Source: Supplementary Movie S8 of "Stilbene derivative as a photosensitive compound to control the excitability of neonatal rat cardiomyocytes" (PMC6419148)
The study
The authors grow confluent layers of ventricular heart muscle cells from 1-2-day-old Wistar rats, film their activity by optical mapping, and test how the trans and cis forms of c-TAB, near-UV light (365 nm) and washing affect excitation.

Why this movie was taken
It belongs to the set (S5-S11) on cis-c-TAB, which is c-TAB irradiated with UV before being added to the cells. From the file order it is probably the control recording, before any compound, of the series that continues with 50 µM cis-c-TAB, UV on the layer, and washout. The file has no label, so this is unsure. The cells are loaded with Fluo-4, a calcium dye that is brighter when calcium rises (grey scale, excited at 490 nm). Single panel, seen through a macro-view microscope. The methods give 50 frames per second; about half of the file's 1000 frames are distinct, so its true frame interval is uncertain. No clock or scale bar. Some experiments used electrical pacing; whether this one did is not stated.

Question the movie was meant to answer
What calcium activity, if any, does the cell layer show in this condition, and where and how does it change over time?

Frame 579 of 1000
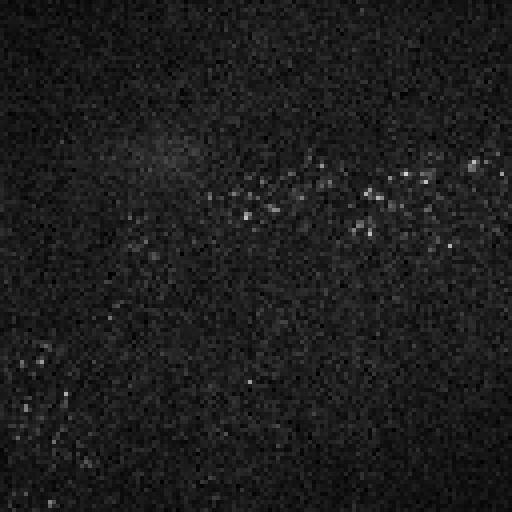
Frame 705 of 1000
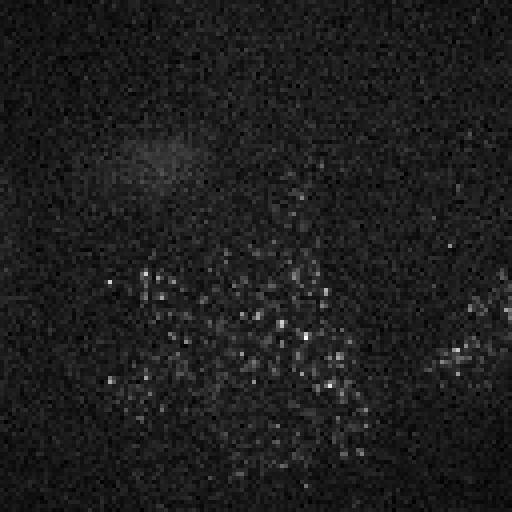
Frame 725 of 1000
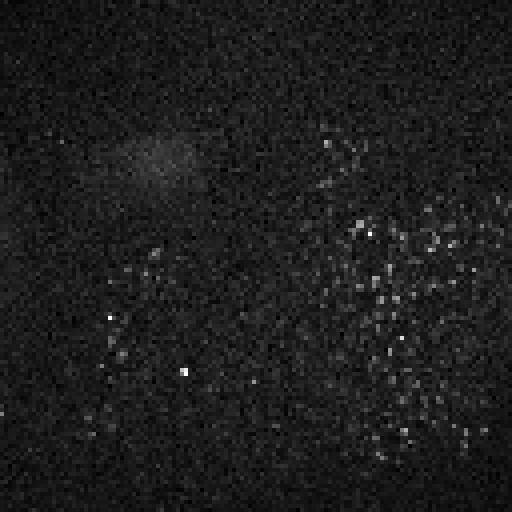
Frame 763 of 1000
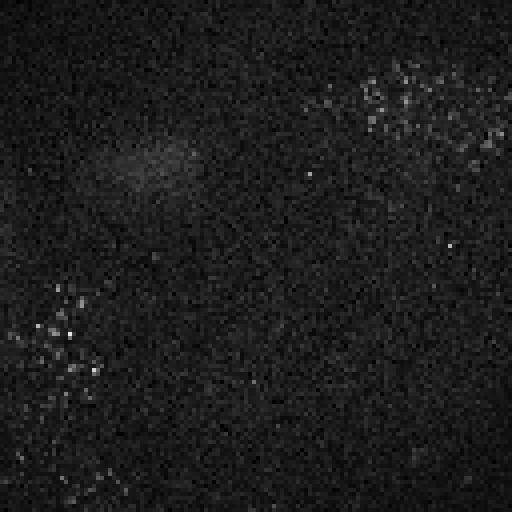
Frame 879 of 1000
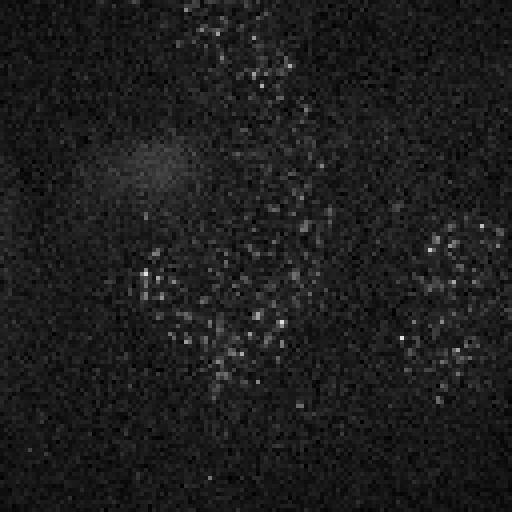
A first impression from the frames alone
A roughly 170-frame clockwise circuit may close late in the movie, contrary to the notes' outside-source reading. Seen: activity climbs the left side (599, 770, 941), reaches the near side of the hazy patch (628, 799, 970), rounds it (656, 827-856, 999), descends into the interior (685, 879-891), then appears as a thin line at the left flank (742, 913) before the next climb. Frames about 171 apart look alike at the left flank and left side, even though the interior was entered from below in one cycle and from above in the next. Inference: the late cells may be driven by a circulating wave, with the left-flank line as its slow segment. The notes held back from calling a loop because the corner lights before the line. That early corner signal may start the climb, or it may be a bystander. If a loop exists, this presumed control already contains re-entry.

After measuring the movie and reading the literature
Control heart-cell sheet develops rotating wave order
In one drug-free film of beating rat heart cells, waves that first sweep straight up the sheet later fire in clockwise order around the left side, with one clean full lap, but whether that lap restarts itself or is restarted by a wave from outside the view cannot be told.

The stronger half of this finding did not pass its key test. The cells do fire in clockwise order late in the film; it is not shown that this order restarts itself.

What is seen. For three beats a front rises from bottom to top about every 166 file frames, and a ring around the left flank has no phase winding. From about frame 577 to the end the same ring carries one clockwise turn, while two control rings stay near zero. An opposite turning point sits near the upper middle. Half-rise times, which need no phase calculation, run in order around the ring from 749 to 923 with no step over 32 frames. That is 1 clean lap in 6 beats. The lap before it is mixed: at 681-687 its descending front meets a wave from below. The next wave from below, expected near 830, does not come, and the interior is then entered from above. So the reader's change of entry direction is right.

What is untested or contrary. A loop needs the flank line to start the next left climb. Tracing the climb backwards leads to the left border in beats 4 and 5 (30 of 30 seeds each) and to the line in only 11 or 12 of 30 in beat 6. After masking a small bright border spot, line and corner are linked to the climb about equally well. In the last beat the lower-left cells fire from left to right, as if an outside wave arrived first. On the other side, the corner keeps 156-160 frames while the climb keeps 168-184, and when the flank interval stretched to 186 the climb stretched to 180 and the corner did not. That is one beat. The reader's refuting condition is therefore only half met: the corner does not share the climb's interval, but it is as well connected to it as the line is. A wider field would decide.

The flank is a slow sector (30-56 frames for one clock hour). The hazy patch activates and is not the core.

Of five other movies opened, one (S11, washout of this series) shows a similar but patchy clockwise order for about two slower turns; alignment with S8 failed. S5 and S7, from the other series, show sweeps.

The supplement confirms S8 as a control. Figures 3-5 and the text report no rotation. Spontaneous re-entry with a slow sector is already published for these cells and dye (PMC4452796). What is left is modest: this one control changed its activation pattern during filming, so a single-beat map of it, as in Figure 4, does not describe the whole recording.

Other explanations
1. Outside wave entering by the left border or lower-left corner restarts the climb each time. For: 30/30 backward traces to the left border in beats 4 and 5; left-to-right firing in beat 6; the corner fires before the climb in beats 4-6. Against: corner intervals 156-160 against 168-184 for the climb, and a drifting lead; the traces may have been pulled to a 3-pixel bright border spot. About 45%.
2. Two rhythms slipping past each other, giving winding without any causal loop. For: left about 177, right about 161 over five beats. Against: the interior took the long interval (192) when entered from the left-side wave. This is compatible with rival 1; about 15% as a full account.
3. Phase-map artefact. Against: control rings near 0, cycles 1-3 at 0, and half-rise times and dF/dt frames show the same lap. Under 3%.
4. Hazy patch as core. Against: it activates once per beat and the singularity lies beside it. About 5%.
5. Electrical pacing. Used in 'several experiments', not stated here. It could set the steady 160-frame rhythm; untestable from the film.

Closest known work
PMC4452796 (opened at passages), the nearest: spontaneous re-entry in neonatal rat ventricular monolayers on glass with Fluo-4, shown by dF/dt snapshots and a ring time-phase plot with a slow sector. Same: cells, dye, unprovoked rotation, slow sector. Differs: stable 255 ms rotation, against about 174 file frames here (about 1.7 s if distinct frames are 20 ms apart). Left as new: only the change from sweep to rotating order within one control film, with a missing wave from below at the change; passages read there do not show such a change.
PMC11351629 (opened at passages): fronts become spiral waves through local heterogeneity, without special pacing, in hypo-osmotic solution. Differs: provoked by the solution.
PMC11458432 (opened at passages): spirals after fast pacing and alternans. Differs: paced.
PMC12665521 (search opening only): re-entries come in opposite pairs, as the two turning points here.

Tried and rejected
The first ring tracer failed on five of six starts because of its search windows; replaced by listed half-rise times. Singularities at the bottom edge and at bright single pixels were set aside as edge or noise events. The S8-S9 image match (z = 34) may be fixed camera pixels. Whole-field autocorrelation (166-168 frames) hides the left-right difference. My earlier statement that the flank line leads the climb at a steady 22-26 frames holds for the last three beats only; over six beats it runs 0 to 26. Backward tracing and path-linking did not separate line from corner and lowered my probability for a self-driven loop from 60% to 40%. Their limits: spatial smoothing of 2-3 px joins nearby fronts, and the linking test gives both routes in all late beats, so it has no power to choose.

